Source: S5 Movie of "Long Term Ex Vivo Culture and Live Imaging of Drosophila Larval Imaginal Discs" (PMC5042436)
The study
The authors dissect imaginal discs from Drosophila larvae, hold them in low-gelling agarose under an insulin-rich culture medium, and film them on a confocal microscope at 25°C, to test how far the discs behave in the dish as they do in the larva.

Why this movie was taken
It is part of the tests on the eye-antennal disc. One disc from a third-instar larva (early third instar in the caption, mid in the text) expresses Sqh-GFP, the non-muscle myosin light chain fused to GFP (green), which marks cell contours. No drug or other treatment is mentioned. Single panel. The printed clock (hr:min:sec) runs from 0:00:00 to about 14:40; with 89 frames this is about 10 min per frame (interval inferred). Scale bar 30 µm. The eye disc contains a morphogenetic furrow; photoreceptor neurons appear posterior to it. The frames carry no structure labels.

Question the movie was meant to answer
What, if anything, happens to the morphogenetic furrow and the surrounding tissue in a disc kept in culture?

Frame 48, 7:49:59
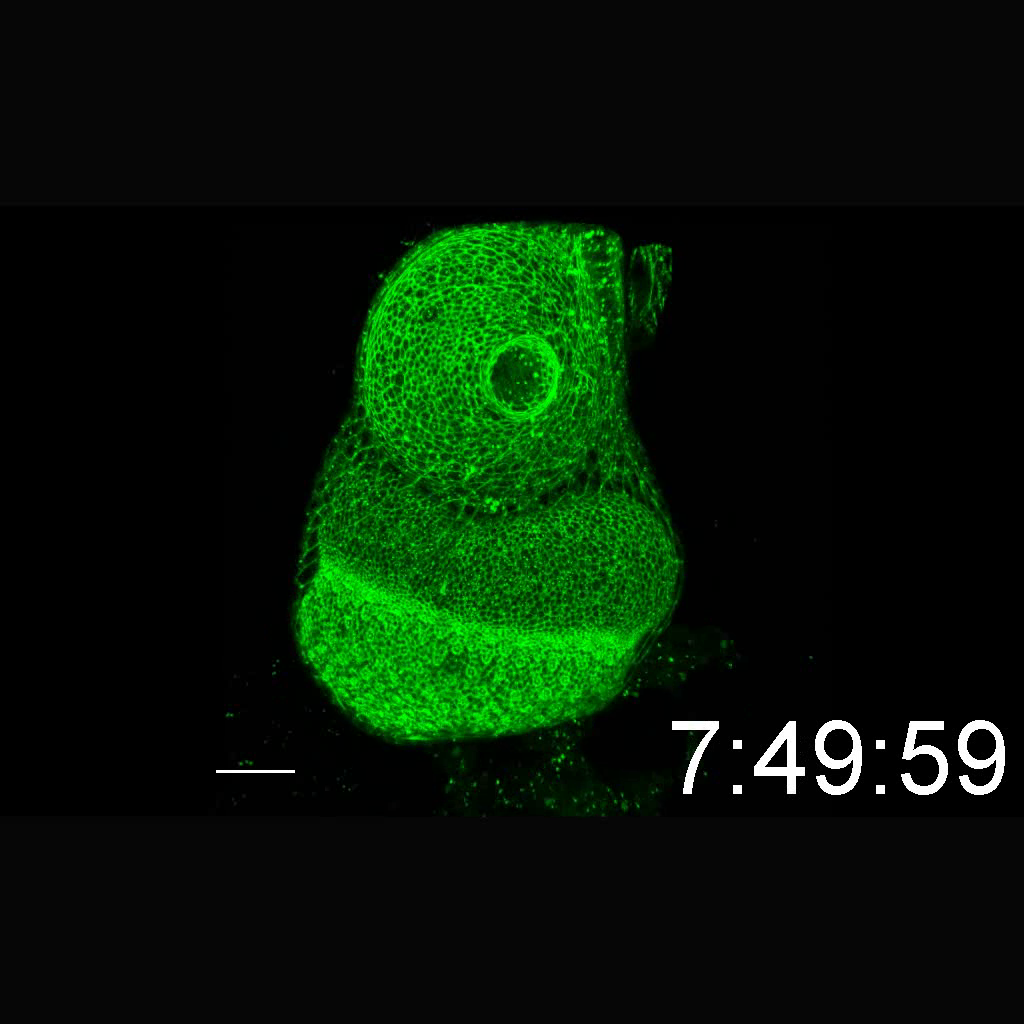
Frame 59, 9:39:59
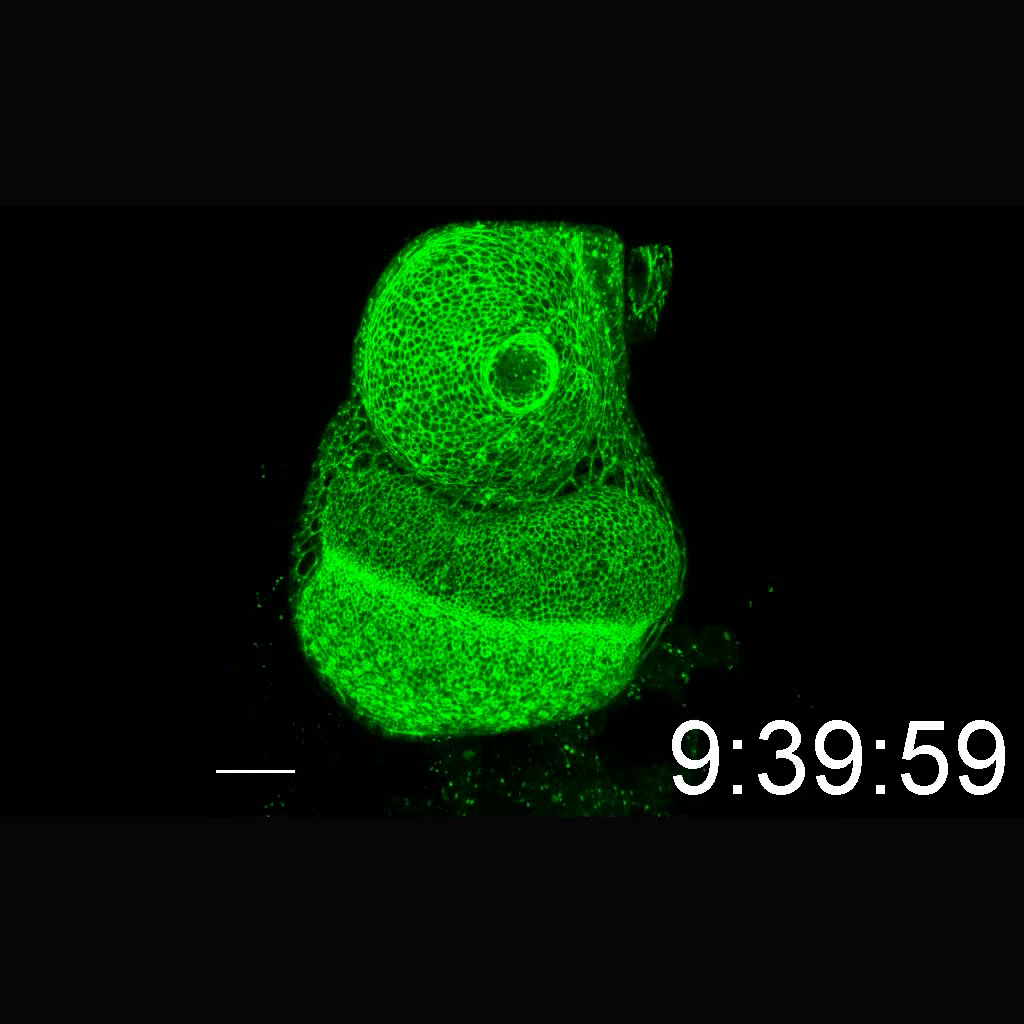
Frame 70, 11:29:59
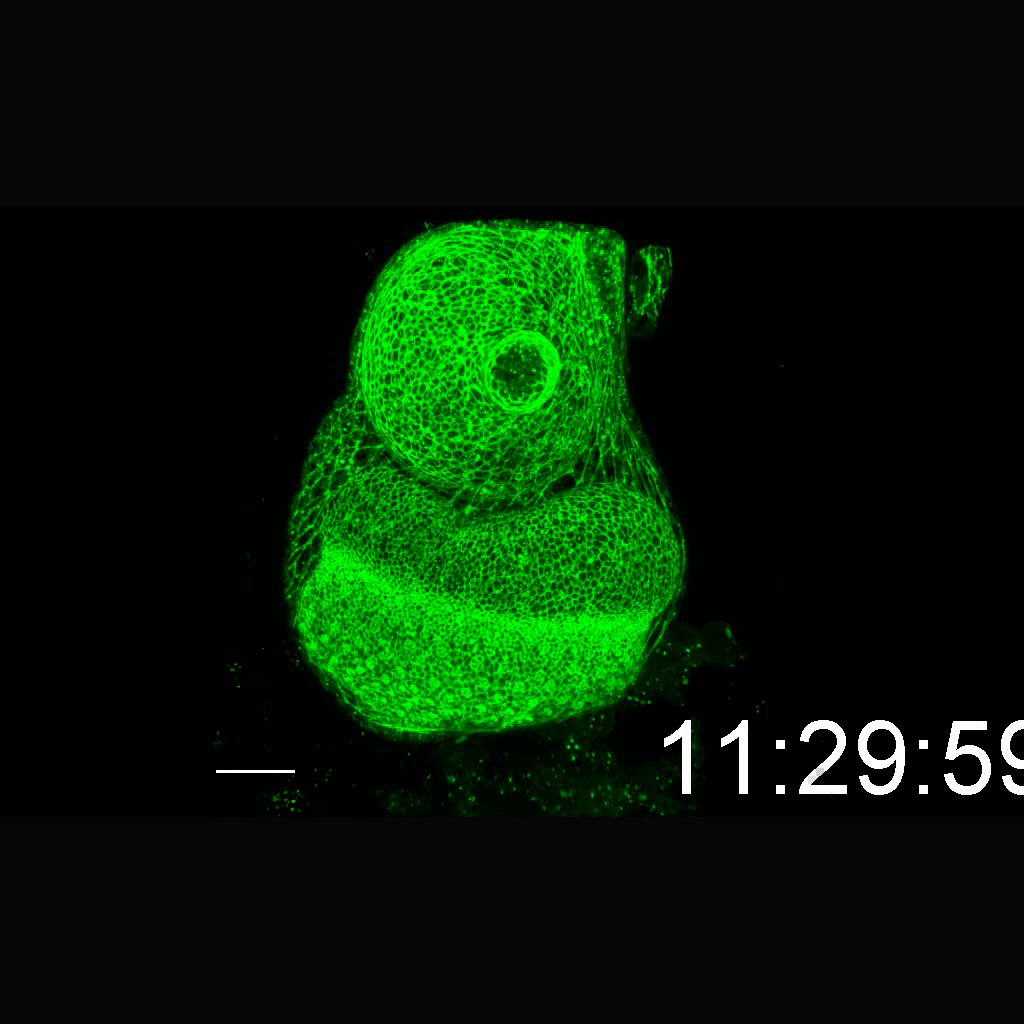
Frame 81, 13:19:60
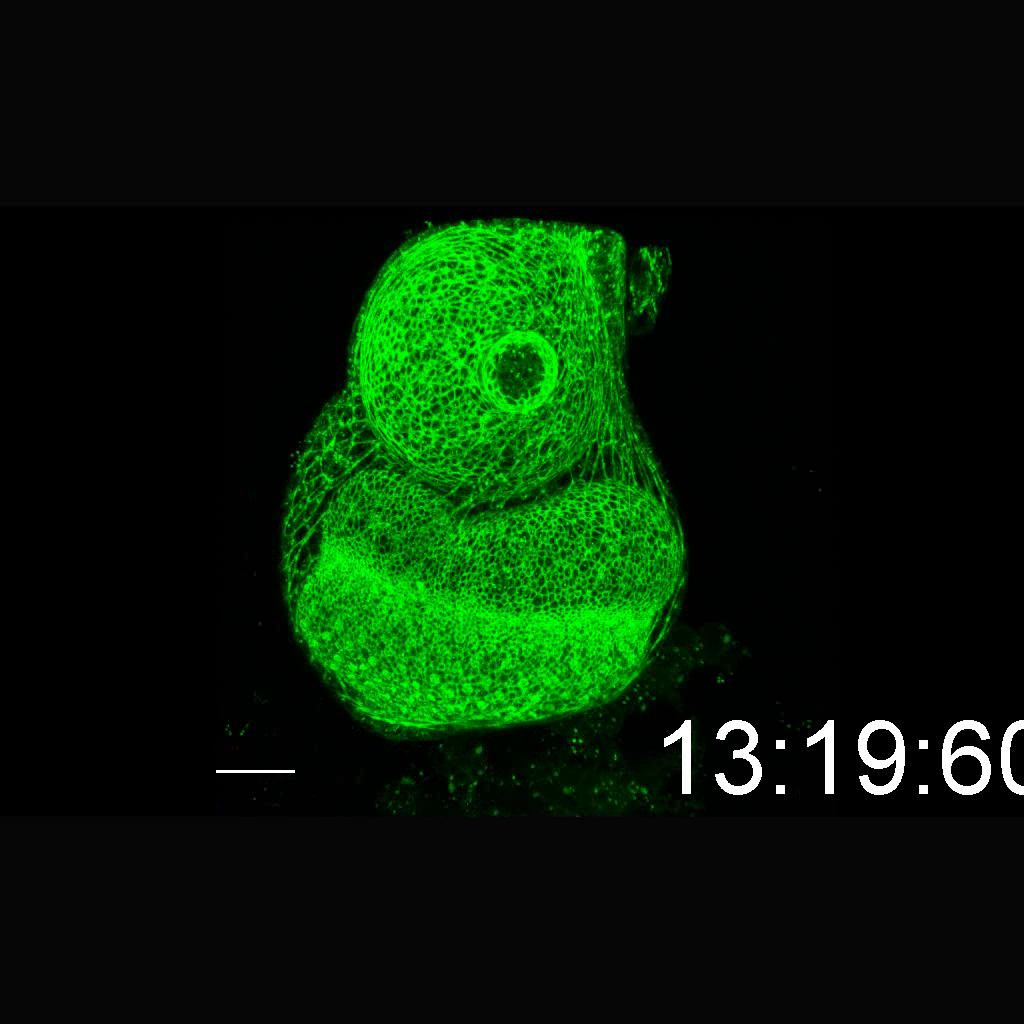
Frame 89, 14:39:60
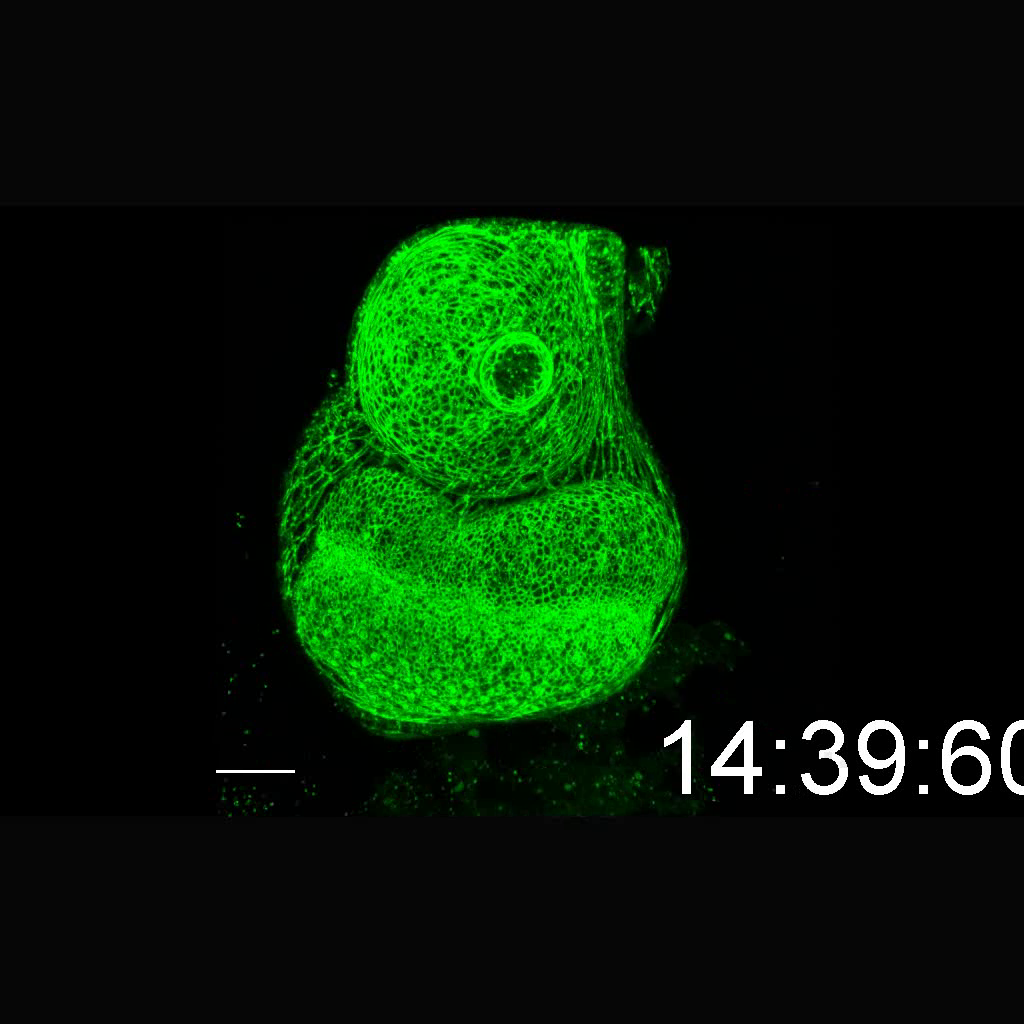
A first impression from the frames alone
The furrow stays constricted but stops recruiting, and its front may even fall back relative to the cells ahead. Seen: the dense band of small cell outlines persists to the end, but by the earlier notes the cells just ahead move 1 to 2 µm farther toward the antenna than the front does, and the band edge becomes grainy. Known: a furrow normally propagates by recruiting anterior cells and releasing posterior ones. Inference: holding the constricted state and spreading it are separable here. The negative gain could mean that edge cells leave the constricted state, a small retreat, and not only an arrest. Stretching of the anterior cells or tilt could give the same numbers.

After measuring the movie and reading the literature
A stalled eye furrow slackens and slips back
In the one disc filmed, after about nine and a half hours in the dish the constricted groove that sweeps across a fly's developing eye stopped gaining on the cells just ahead of it, and its front edge lengthened and slipped back by roughly 1 to 3 micrometres relative to those nearby cells.

What could not be tested comes first: there is one disc in one flat movie, no depth data, and single-cell areas were too noisy to use. Whether cells leave the constricted state, and why, is therefore open.

In the fly eye disc a band of apically constricted cells, the morphogenetic furrow, advances by taking in cells ahead and releasing cells behind. The reader proposed that in this cultured disc the band stops recruiting after about 9.7 h and may fall back. I followed tissue with dense optical flow, which recovered imposed movements to about 0.04 px, and compared it with the band's front edge.

The observation holds in this disc. The front gained on tissue 4.6 µm ahead in 4 of 4 windows from frame 12 to 59, about 5 µm in all, then lost 1.5 µm (gradient edge) or 2.6 µm (half-height edge) over frames 59-89. Of cell seeds ahead, 8 of 76 entered the band earlier and 0 of 80 later; 8 of 33 inside ended outside, mostly by less than a cell. The front still moved 4.4 µm in the image, so the late "progress" is tissue carrying the band. Blur, gain and gamma changes push the edge forward, not back.

Several measurements cut the other way. On the gradient edge the loss is gone 17 µm ahead and reversed at 23 µm, and near zero on the right. Brightening at frames 43-50 may inflate the gain just before the turn.

The interpretation is partly supported. Edge tissue lengthened 25% along the anterior-posterior axis in 18 of 18 columns, while tissue 34-58 px ahead shortened, against anterior stretching. The band lost myosin contrast (1.95 to 1.58), though this began before the stall. "Stays constricted" is too strong: the band persists but blurs. One-axis extension could equally be local flattening of the groove.

The source paper presents the movie as furrow progression and mentions a stop only at 36 h. More caspase staining and fewer mitoses by 12 h make failing culture the simplest cause, untested here; light damage cannot be separated. Gallagher and colleagues, the nearest work, report progressive furrow slowdown ex vivo, cause unknown, and normal dilation about 10 µm behind the furrow. What is left as new is a net local fall-back and lengthening at the front edge. The elav movie advances to 14.7 h, but marks a later step in another disc.

I call it a real, small, local effect in one disc: a known slowdown carried to a stall with slight slippage.

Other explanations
1. Local groove flattening or tilt in projection (about 30%). For: AP-only strain (lateral x1.02), left stronger than right. Against: a uniform tilt would not lengthen the edge while shortening tissue farther ahead. Local flattening is untested without z.

2. Edge-definition artefact as the whole explanation (about 10%). Against: blur, gain with clipping and gamma move the edge FORWARD by 0.06 to 1.3 µm and an added veil by 0; 0 of 5 image changes moves it back, and strip strain is largely independent of the edge. For: the two definitions differ in size and one gives a near-zero loss late and on the right; brightening may inflate the gain just before the turn.

3. Stretching of anterior cells (about 5%). Against: the strip 34-58 px ahead shortens; the 10-34 px strip shortens or is neutral. For: noisy watershed areas 14-36 px ahead rise.

4. Normal cell flow. Anterior flow at furrow speed is normal and explains why lab-frame advance exceeds recruitment before frame 59. It does not predict net negative gain.

5. Light damage: a possible cause within the leading reading, not separable from culture age. The paper blames laser exposure for fewer rows when imaging.

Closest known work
Nearest: PMC8863370 (Gallagher 2022; passages read), ex vivo eye discs with cell tracking. Same: furrow movement and anterior cell flow slow progressively in culture, cause unknown; cells ahead flow forward with the furrow. Normal contraction peaks about 10 µm ahead and dilation about 10 µm behind. Left as new: in the passages read, no full stall, no negative gain and no lengthening at the front edge.

PMC10117938 (review; passages read): the same flow, and the normal constriction and re-expansion cycle; no retreat in the passages read.

PMC12180983 (disc culture protocol; passages read): development may be slower in culture; no furrow measurement in the passages read.

PMC5042436 (source; read): stop at 36 h, not at 9.7 h.

PMC8896829 (optogenetic loss of myosin in embryo mesoderm; not opened, abstract only): early folds relax when contractility is removed; different tissue and trigger.

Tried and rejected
Watershed cell areas by distance from the front: too noisy, counts depend on smoothing, no clean constriction gradient even early, so neither their null nor their positive results decide. Blur, gain, gamma and veil controls: 0 of 5 produces a backward shift. Anterior stretch: disfavoured by strip lengths. Early frames 1-11: disc settling, large dilation everywhere, not used. S4 as a replicate: marks neurons, not the furrow (28 failed, 32). S3 shows the antenna with a corner of another region. Two repeated open requests gave folders already open; contents identified from the pictures as S4 and S3.

